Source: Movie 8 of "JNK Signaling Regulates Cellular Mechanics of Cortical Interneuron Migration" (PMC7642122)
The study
The authors film inhibitory interneurons from the medial ganglionic eminence (MGE) of embryonic day 14.5 mice as they migrate in culture, and test what JNK signalling does in them, using a drug inhibitor or genetic deletion of Jnk.

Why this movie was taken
It belongs to the genetic experiments on nucleokinesis, the forward movement of the cell body during migration. MGE explants, wild-type (WT) or lacking all three Jnk genes in the interneurons (conditional triple knockout, cTKO), grew for 24 h on wild-type cortical cells. Interneurons carry Dlx5/6-Cre-IRES-EGFP and appear green; the feeder cells carry no label. There are two clips, each of live confocal imaging: WT (opened by a title card), then cTKO. Open arrowheads mark the cell body being followed. The methods give z-series every 2 to 2.5 min with a 40x objective for high-resolution imaging, probably used here. Scale bar 15 µm; the printed clock reads 1:15:00 (apparently h:min:s) in the last frame.

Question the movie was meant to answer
How do the cell bodies of WT and cTKO interneurons move over time, and do the two differ?

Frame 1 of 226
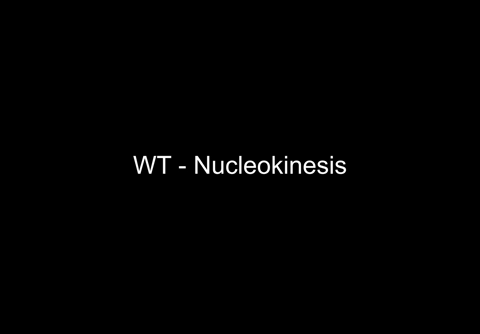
Cortical inhibitory interneurons are born in the MGE and must crawl a long way to the cortex; here they leave an MGE explant and migrate over a lawn of unlabelled wild-type cortical cells. In such neurons, other work describes a two-step cycle. The leading process extends and branches to sample the path, and a cytoplasmic swelling carrying the centrosome and Golgi forms ahead of the nucleus. The nucleus then jumps into it, pulled by microtubules and dynein and pushed by actomyosin contraction at the rear. This saltatory jump is nucleokinesis, so the cell body normally alternates between pauses and rapid advances.

JNK is a kinase family encoded by three genes, and its known substrates include microtubule regulators such as doublecortin and MAP1B, which makes the coupling between leading process and nucleus a plausible point of control. Removing all three genes only in the interneurons asks whether they need their own JNK to move the cell body, since the feeder cells stay normal. EGFP from the Dlx5/6-Cre transgene fills the interneurons and reports cell shape; it does not report JNK activity or mark the nucleus specifically.

No cell is visible yet: the title card announces the wild-type clip, so the migratory state of these neurons remains unknown.

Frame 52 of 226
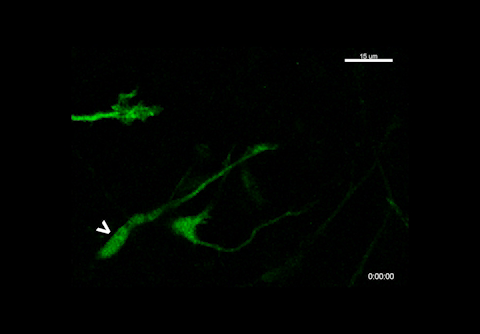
The wild-type interneuron is polarised for migration and looks poised between nuclear jumps. Its elongated cell body sits at the rear with no obvious trailing process, and it extends one leading process of roughly 50 µm that ends in a widened tip, probably a growth cone. Fine side processes near the shaft may be its branches, though they could belong to neighbours.

Just ahead of the cell body, the proximal leading process is thickened, set off by a slight narrowing. This fits the cytoplasmic swelling that precedes nucleokinesis, where the centrosome and Golgi would gather, but EGFP cannot show those organelles, and a single time point cannot tell a forming swelling from one the nucleus is already entering.

A neighbouring interneuron has a rounder body with a short, broad process and a long, thin one, while another cell's process ends in a ruffled growth cone, so the cells differ in shape. The clock reads zero, so no movement can be judged yet.

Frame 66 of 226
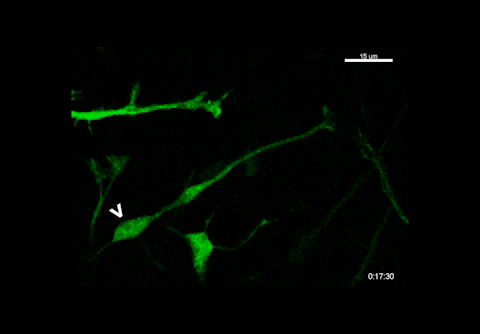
The wild-type interneuron is loading for a nuclear jump: its front and swelling run ahead while the cell body lags. The leading process tip advances about 18 µm in 17.5 min and opens into a small forked growth cone. The swelling moves forward by a similar distance and ends as a compact spindle, joined to the cell body by a thinned neck. That separation, growing from roughly 12 to 22 µm, argues that the nucleus was not already entering the swelling at time zero.

The cell body barely moves for 10 min, then its rear draws in and it shifts forward several micrometres by 15 min, becoming shorter and plumper and leaving a thin trailing process. Rear actomyosin contraction probably drives this, with microtubules and dynein pulling from the swelling, though neither is visible.

Growth cones elsewhere are also exploring: one nearby process splits into two tips, and the neighbouring interneuron shortens its long process while growing a new one from the opposite side.

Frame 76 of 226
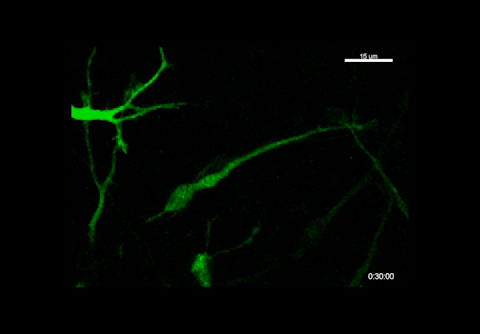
The wild-type interneuron makes its nuclear jump. The cell body hardly moves until 25 min while the swelling keeps creeping forward, so the gap first widens from about 22 to 26 µm across a thin neck. By 27.5 min the soma's rear has become blunt and its front tapers into the neck, after an advance of about 4 to 5 µm. It then leaps roughly 14 µm in 2.5 min.

The swelling gains only about 7 µm over the whole interval, so the leap cuts the gap to about 10 µm and a short, broad bridge replaces the neck. The cell body is catching up with its swelling but remains distinct from it. The blunt rear fits actomyosin contraction and the tapered front fits pulling through microtubules, probably acting together.

The leading tip reaches a neighbour's process and appears to extend past it, though the overlap obscures ownership. The bright neighbour meanwhile shortens its original tip and grows side branches, remodelling its leading process.

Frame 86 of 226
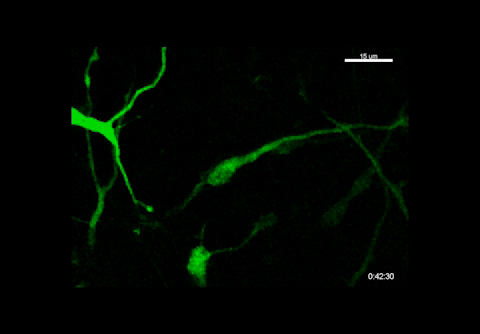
The wild-type interneuron completes its nuclear jump and returns to a pause. The cell body advances about 12 µm between 30 and 35 min, closes the remaining gap and merges with the swelling into one spindle. It then slows, creeping only a few micrometres by 40 min before almost stopping. The nucleus has probably entered the swelling, though EGFP cannot show its boundary.

The rear draws out a trailing process of roughly 15 µm, suggesting that adhesions there release slowly. From 40 min the proximal leading process is broader ahead of the rounded soma, possibly the next swelling forming. The leading tip has clearly passed the neighbour's process, so leading-process growth continues while the soma rests.

The bright neighbour appears to be choosing a branch: one branch extends about 20 µm behind a ruffled growth cone and thickens at its base, while its sibling shrinks. The cone has narrowed to a small bulb by 42.5 min, so its advance may be pausing.

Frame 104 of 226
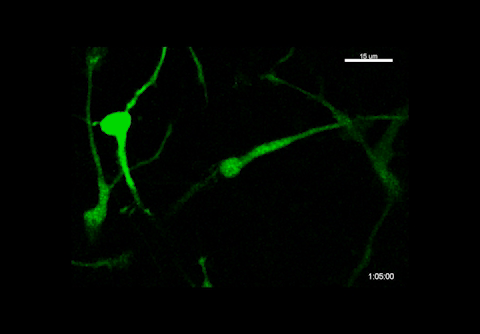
The wild-type interneuron prepares a second cycle: a new swelling separates from the resting cell body. From about 50 min a narrow neck appears between them, and by 60 min their centres lie about 14 µm apart. This supports the earlier guess that the broadened proximal process was the next swelling. Meanwhile the soma advances only about 3 µm in 22.5 min and becomes small and round. By 65 min the neck is broader, perhaps as the coupling to the nucleus tightens, but no jump has followed.

The rear is remodelled during this rest. The base of the trailing process frays into several strands by 47.5 min, then gathers into a bright bulge about 9 to 12 µm behind the soma from 52.5 to 60 min. By 62.5 min the bulge is gone and the process is thin, so its cytoplasm probably drained into the soma; EGFP cannot show whether any organelle was in it.

The bright neighbour glides its soma up to the branch point, mostly between 45 and 52.5 min, then rounds up. Its lower branch thickens although its tip barely advances, which fits selection of that branch; the upper branch still persists. Behind it, a dimmer interneuron extends a redirected side branch behind a growth cone until 60 min, then shortens it as its own cell body approaches the fork. The neighbour below the followed cell, which shortened its long process earlier, leaves the field by 65 min.

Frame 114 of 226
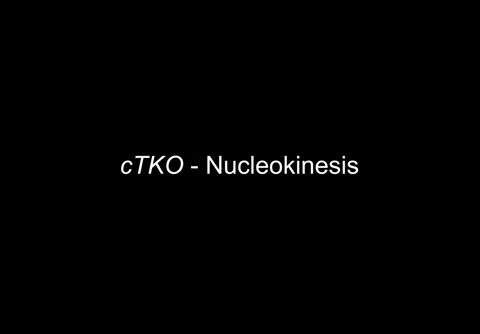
The wild-type interneuron makes a second nuclear jump. Between 65 and 67.5 min the round soma leaps roughly 10 µm into the waiting swelling, and the two become one spindle with a tapered rear. It then creeps about 4 to 5 µm by 72.5 min. The broadened neck therefore did come just before the jump, which fits tightening coupling to the nucleus without proving it. The jumps lie about 35 min apart, each preceded by a swelling that moved ahead, so this cell repeats a full two-step cycle.

Its neighbours keep exploring. The bright interneuron's soma stays put while its lower branch forks and sends one tip out about 15 µm by 70 min. The dimmer cell's side branch, earlier shortening, regrows behind a spread growth cone as its soma elongates and moves toward the fork.

The cTKO clip is now announced, but no Jnk-deficient cell is visible. The wild-type baseline is two jumps, from a single cell.

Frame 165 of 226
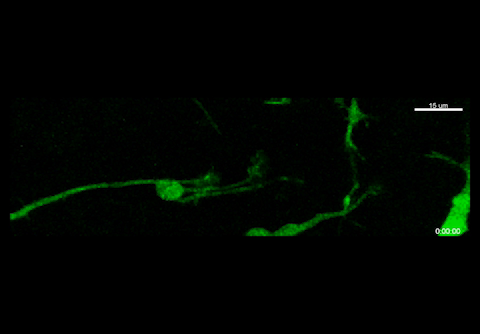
The Jnk-deficient interneurons still build migratory shapes, so making processes, branches and growth cones does not strictly require their own JNK. The most completely visible cell has a round soma about 8 µm across, with several fine processes leaving one side, roughly 10 to 30 µm long or more, some ending in ruffled growth cones. A long, smooth process of at least 45 µm reaches the opposite side, but it runs along the edge of this soma and seems to continue beyond it. It may therefore be the leading process of another cell whose body lies outside the field. No arrowhead yet shows which cell is to be followed.

No distinct swelling stands out beside the round soma. That need not be a defect: the wild-type soma was also round while resting between jumps. A second cell, cut off by the field edge, shows two adjoining bulges behind a forked process, possibly a soma and its swelling, which would suggest that swelling formation can occur without JNK.

The clock reads zero, so nucleokinesis cannot yet be compared with wild type.

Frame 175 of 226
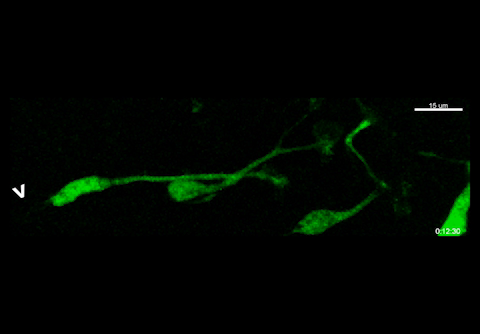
The followed Jnk-deficient interneuron makes a nuclear jump, so swelling formation and fast translocation can occur without its own JNK. Its soma enters the field by 5 min, at the base of the long smooth process, which is therefore its leading process. The soma pauses until 7.5 min while the proximal process thickens, and by 10 min has begun to move, with a swelling about 18 µm ahead beyond a tapering neck. Within 2.5 min the rear then leaps roughly 11 µm, and soma and swelling merge into one spindle with a faint trailing process. This resembles wild-type jumps; any defect may lie in pausing or frequency.

A short side branch sprouts near the swelling, then retracts. The round soma creeps only about 5 µm while its own branch grows over 20 µm and forks. The lower cell's two bulges merge as its soma advances between 2.5 and 7.5 min, supporting the soma-and-swelling reading.

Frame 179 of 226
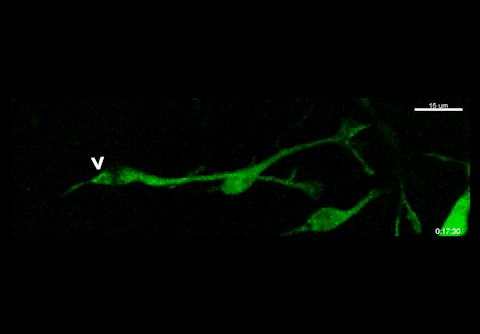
The followed Jnk-deficient interneuron keeps translocating instead of pausing at once. Its rear advances roughly 8 µm by 15 min while its front barely moves, so the soma shortens and draws out a clear trailing process. Cell material then shifts ahead by 17.5 min. The sequence fits rear contraction followed by forward flow. A dim zone stays in place while the cell passes it, perhaps a constriction or a part outside the imaged planes; EGFP cannot identify it as nucleus. The proximal process is thickened ahead, possibly the next swelling. Its leading tip gains about 10 µm and spreads into a growth cone beside a new side branch.

The round soma ends its pause, creeping about 4 µm and then leaping roughly 12 µm into the base of its leading branch. Its thin upper branch shrinks to a stub, consistent with branch selection. A second cTKO cell can therefore jump at a wild-type-like pace. The lower soma nearly rests, becoming rounder.

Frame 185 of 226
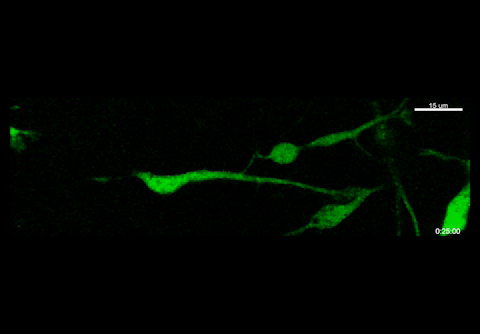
The followed Jnk-deficient interneuron finishes its translocation and slows without clearly stopping. Its rear draws in by about 9 µm by 20 min, then only about 3 µm per 2.5 min, while the soma rounds up ahead of a trailing process that thins to a beaded strand, probably as old adhesions release. The dim zone is no longer evident by 22.5 min. The proximal process stays thick but continuous with the soma, so no separate swelling has re-formed. A side branch beneath the soma appears at 22.5 min and is gone by 25 min; the leading tip gains roughly 10 µm and reaches the lower cell's process.

The round soma advances another 15 µm or so by 22.5 min, then nearly stops. By 25 min a spindle-shaped swelling stands about 16 µm ahead across a narrow neck, direct evidence that a cTKO cell can reset for another cycle. Its upper branch extends while the lower thins, consistent with branch selection. A kinked strand joins its rear to the followed cell's leading process; it could be the round cell's trailing process, a side branch of the followed cell, or the two touching.

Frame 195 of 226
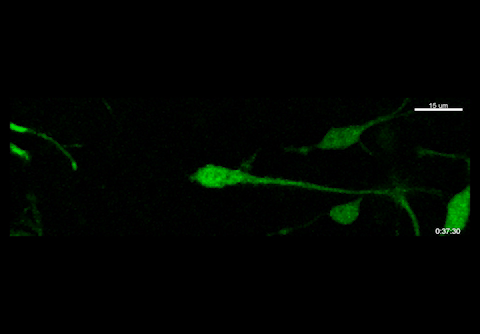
The followed Jnk-deficient interneuron completes a second cycle. The thickened process resolves by 27.5 min into a swelling about 13 µm ahead, and the neck is thinnest at 30 min. The soma creeps only 1 to 2 µm per 2.5 min, then the neck broadens and the rear moves about 11 µm between 32.5 and 37.5 min, merging soma and swelling as the trailing process retracts. This advance is spread over two intervals, so it is slower than the cell's first jump. Rear contraction probably contributes.

The round cTKO soma rests from 30 to 35 min, then leaps about 14 µm into its swelling at the fork. Both cells repeat their jumps after roughly 20 to 25 min, sooner than the 35 min of the one wild-type cell, although few cycles are sampled. JNK loss therefore does not abolish repeated nucleokinesis here.

The strand between the two cells parts from the round soma by 27.5 min but stays rooted on the followed cell's leading process as a straight side branch of about 15 µm, so most of it probably belonged to that cell; it has shortened by 37.5 min. The lower soma rounds up and nearly rests.

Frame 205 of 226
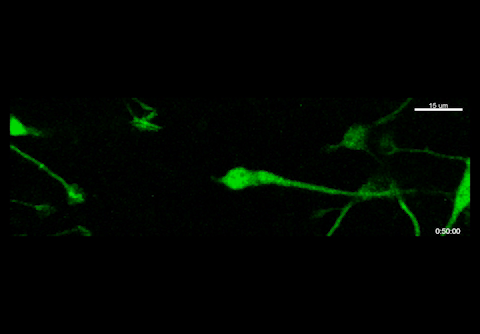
The followed Jnk-deficient interneuron rests, reloads and starts a third jump. Its soma stays almost put from 37.5 to 47.5 min while the swelling moves from about 8 to 16 µm ahead, leaving a narrow neck. Within 2.5 min the soma then advances roughly 8 µm, halving that gap without merging. A true pause and fast forward coupling therefore remain possible without its own JNK. This jump begins only 10 to 15 min after the last, and is so far shorter than the earlier ones.

A trailing process of about 8 µm reappears during the rest and starts retracting before the jump, consistent with rear release or contraction. The proximal side branch also disappears.

The lower soma moves about 7 µm onto the followed cell's leading process by 42.5 min, while branched processes appear at its rear. They may mark a change of polarity, although another cell could own them. The upper soma creeps only 4 to 5 µm and withdraws its tail. Elsewhere, a growth cone advances nearly 20 µm.

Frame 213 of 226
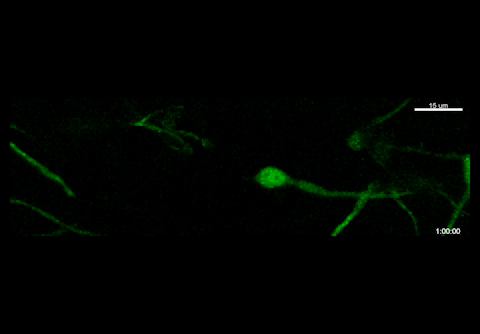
The followed Jnk-deficient interneuron completes its third jump, rests and reloads. Soma and swelling merge by 52.5 min into one spindle, then the rear draws in about 7 µm by 55 min, leaving a beaded trailing strand. The late rear retraction fits actomyosin contraction after the soma has been coupled forward, though neither force is visible. The soma rounds up and stops by 57.5 min, while the proximal process thickens; by 60 min a modest swelling lies about 12 µm ahead across a neck. Counting its start, this jump covers about 18 µm, as long as the earlier ones.

Elsewhere, a forked growth cone sends several tips out, one by about 15 µm, while another collapses to a blunt tip. The upper soma grows a rear process to about 13 µm, then loses it by 57.5 min. Both neighbouring somata fade, probably by leaving the imaged depth; the dimmer field at 60 min makes loss of thin processes uncertain.

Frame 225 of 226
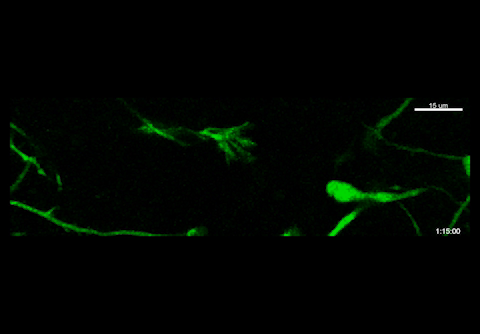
The followed Jnk-deficient interneuron completes a fourth cycle and probably begins a fifth. The soma barely moves until 65 min, when a thin neck separates it from a swelling about 16 µm ahead. It then travels roughly 14 to 16 µm by 70 min: the rear advances about 6 µm as soma and swelling merge by 67.5 min, and draws in another 8 µm afterwards. Forward coupling and rear retraction therefore overlap within the 2.5 min sampling. A thin trailing process at 70 min is gone by 72.5 min.

By then a new swelling lies about 17 µm ahead across a narrow neck, although a faint body and other processes overlap it. The soma advances another 5 µm by 75 min while the swelling barely moves and the neck broadens, consistent with renewed coupling.

Its jumps therefore recur, but at uneven intervals, with no loss of nucleokinesis. The wild-type cell made two in a similar time; single cells cannot show whether JNK loss alters average jump size, pausing or speed.

Another process extends over 20 µm behind its growth cone, while the upper growth cone fans into several fingers, so motile tips also persist.

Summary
Migrating interneurons extend and branch a leading process, advance a swelling ahead of the soma, then pull and push the soma into it. In other work, this swelling carries the centrosome and Golgi, and rear actomyosin pushes the nucleus while microtubules add limited pull (PMC4396449). EGFP shows only cell shape here.

The followed wild-type cell moved its swelling about 22 µm ahead by 17.5 min and 26 µm by 25 min, jumped mainly between 27.5 and 35 min, and rested while its trailing process frayed, held a bulge at 52.5–60 min, then thinned. A new swelling separated from about 50 min, and a second jump of roughly 10 µm came by 67.5 min.

The followed cTKO cell ran the same cycle without its own JNK. It jumped at 10–12.5 min and kept advancing until about 25 min, roughly 40 µm in all. It jumped again at 32.5–37.5, 47.5–55 and 65–70 min, with swellings about 12–18 µm ahead, and probably began a fifth jump by 75 min. A second cTKO soma also jumped repeatedly. Growth cones and branches kept remodelling in both genotypes.

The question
The movie answers this partly. Somata of both genotypes alternate pauses with rapid advances into a swelling, so nucleokinesis does not strictly require the interneuron's own JNK (wild type, frames 52–114; cTKO, frames 165–225). The wild-type cell made two main jumps about 35 min apart; the cTKO cell made four, at uneven intervals of roughly 15–25 min. The wild-type soma moved about 60 µm in 72.5 min and the cTKO soma about 100 µm in 65 min, so this cTKO cell was not slower. By contrast, in the companion inhibitor movie the drug-treated soma moved only about 28 µm in 86 min, against about 65 µm in 78 min for its control. Whether genetic JNK loss changes average speed, jump length or pausing remains unanswered: one followed cell per genotype cannot separate genotype from cell-to-cell variation.

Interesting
1. The neck between soma and swelling broadened before several jumps, in both genotypes. This could mark tightening nuclear coupling, or merely the nucleus starting to enter. Confidence is moderate. Imaging nucleus, centrosome and microtubules together, then blocking dynein, would separate these.

2. The balance of forces may vary. In the cTKO cell's third and fourth jumps the whole soma, rear included, moved into the swelling and the rear then drew in 7–8 µm more; at 12.5–15 min the rear drew in about 8 µm while the front barely moved. Pulling and pushing might be used flexibly. Confidence is low at 2.5 min sampling. Faster imaging of myosin II with a nuclear marker, plus local myosin inhibition, would test it.

3. Branch choice may precede soma arrival: the bright wild-type neighbour's lower branch thickened while one sibling shrank, though an upper branch persisted, and a cTKO soma leapt into one branch as another dwindled. Early microtubule or organelle commitment could explain this. Confidence is low to moderate. Tracking the centrosome at forks, then cutting the thicker branch by laser, would show whether it directs the soma.

